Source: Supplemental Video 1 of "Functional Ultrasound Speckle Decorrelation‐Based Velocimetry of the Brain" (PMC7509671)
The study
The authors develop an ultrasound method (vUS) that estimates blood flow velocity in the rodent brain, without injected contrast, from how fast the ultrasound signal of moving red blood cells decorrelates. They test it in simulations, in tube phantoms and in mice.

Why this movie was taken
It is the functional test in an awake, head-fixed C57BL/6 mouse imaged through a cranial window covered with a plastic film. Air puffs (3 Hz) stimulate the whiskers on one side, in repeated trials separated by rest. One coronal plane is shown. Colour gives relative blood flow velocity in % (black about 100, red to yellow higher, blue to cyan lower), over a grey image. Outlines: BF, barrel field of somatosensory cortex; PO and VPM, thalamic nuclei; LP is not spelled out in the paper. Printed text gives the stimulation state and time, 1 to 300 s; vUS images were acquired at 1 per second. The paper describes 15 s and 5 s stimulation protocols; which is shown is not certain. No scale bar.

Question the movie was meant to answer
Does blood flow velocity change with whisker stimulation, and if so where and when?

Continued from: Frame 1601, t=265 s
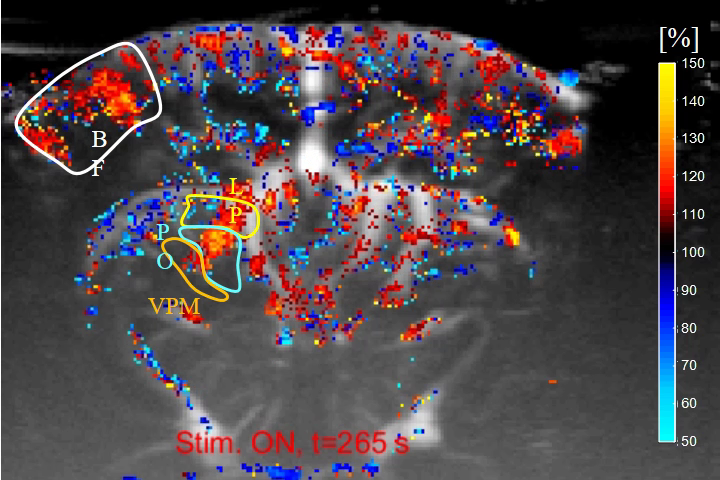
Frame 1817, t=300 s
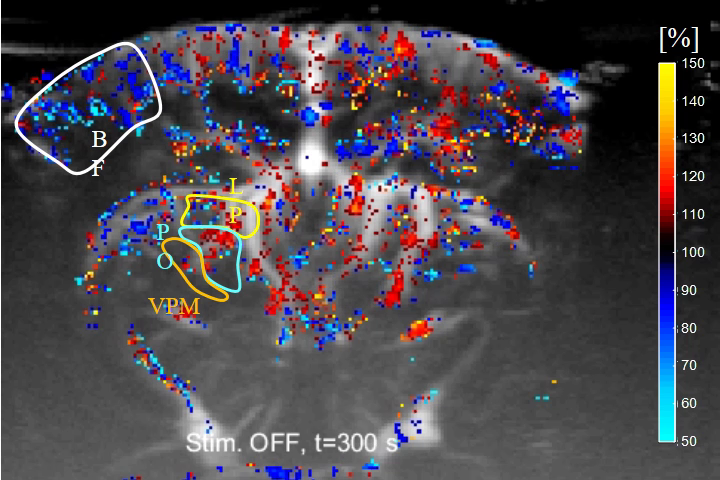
The whisker pathway's vessels complete a sixth dilation, then the barrel field swings into a long low. At 270 s, with puffs on, red cells in BF's core run about 20–40% fast and fast flow fills more of dorsal PO. By 276 s, puffs off, both hold only faint patches; PO is near baseline by 282 s.

Medial BF then runs about 10–25% slow in patches from 282 s and is lowest near 296 s. Both dorsal cortices slow with it at first, so vasomotion or falling arousal probably contributes. Yet at 296 s medial BF averages about 12% below reference, against 2–4% for dorsal cortex on either side, and at 300 s much of that cortex has turned mixed or fast while BF stays partly slow. This favours an added local undershoot, though one that deepens 25 s after the puffs is slow for arterioles simply overshooting their tone.

At 300 s PO and medial LP regain patches about 10–20% fast, alongside midline and opposite thalamus. Another bout would be due about now, so anticipation is possible, but spontaneous drift fits equally well.

Across six bouts, BF and PO accelerate reproducibly within seconds of the puffs; VPM stays mostly quiet. BF's core peaks lower by the end, about 27% against 39% in the first bout, largely because each later response starts from a lower level; PO shows no such decline.

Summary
Puffed whiskers should drive neurons through trigeminal brainstem and thalamus to the barrel field (BF). In other work, active neurons and their neighbours relax arterioles, so red cells move faster; this movie maps only that last step, relative to the mouse's own rest. Six 15 s bouts of puffs began at 31, 76, 121, 166, 211 and 256 s. Each time BF's core ran about 15–50% fast and PO's about 15–45%, often continuous with medial LP. Averaged over the bouts, medial BF gained about 20% and the whole PO outline about 10%, but VPM only 2%. Flow fell by half within about 1–5 s of the end and neared baseline in 5–15 s. PO emptied before BF in the first three bouts; in the fourth and fifth a low tail lasted longer in PO. BF then dipped 10–20% in patches after every bout but the first. Shared changes, probably from arousal, movement or vasomotion, overlay this: thalamus on both sides quickened without puffs near 150 and 206 s, and dorsal cortex slowed late in or after several bouts.

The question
Yes: red-cell velocity rises with whisker stimulation, in BF and in PO reaching medial LP, in all six bouts, and fades afterwards. The clearest frames are 92 s, where BF and PO stay fast just after the puffs while the opposite cortex is slow, and 169 s with puffs on; 1 and 300 s give the resting contrast. The answer is clear for BF but partial for PO: the matching opposite thalamus also rose in every bout, by about 6% on average, and exceeded PO in the fifth. Timing is good to a few seconds only. Neighbouring maps appear to share about 5 s of signal, so BF seems to rise a second or two before the ON label, and neither BF nor PO leads consistently. VPM's near quiet does not show silent neurons.

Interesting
1. PO's flow responds while VPM's barely changes, although VPM is the main whisker relay. VPM may have weaker coupling, or vessels this method samples poorly; only about 40% of its outline ever showed a change, against 55% of PO. I am confident of the pattern, not the cause. Recording spikes in both nuclei alongside vUS, then silencing barrel cortex, would test coupling and feedback.

2. Thalamic flow on both sides surges without puffs, and at 226 s stays fast while dorsal cortex is mixed to slow. In awake mice PO and LP neurons track whisking and pupil size even with somatosensory cortex silenced (PMC8660016), so an arousal signal is a good candidate; separate arterial supply is another. I am fairly confident thalamus and cortex diverge, but unsure why. The weaker rise in opposite lateral cortex may be partly evoked, since same-side puffs and sound also raise barrel-cortex blood volume (PMC7758068). Pupil, whisker and locomotion tracking, plus sessions with no puffs, sound only or irregular intervals, would separate these.

3. Medial BF falls below reference after later bouts, reaching about 12% low at 296 s while dorsal cortex is only 2–4% low. BF's core peak also drops from about 39% to 27% over six bouts, largely because it starts from a lower level. Arterioles may overshoot their resting tone, neurons may be suppressed, or BF's baseline may drift. My confidence is low to moderate, since dorsal cortex often slows too and the lows deepen late in each rest. Longer rest periods, trial averaging against the opposite BF, and arteriole-diameter imaging with neuronal recording would test this.

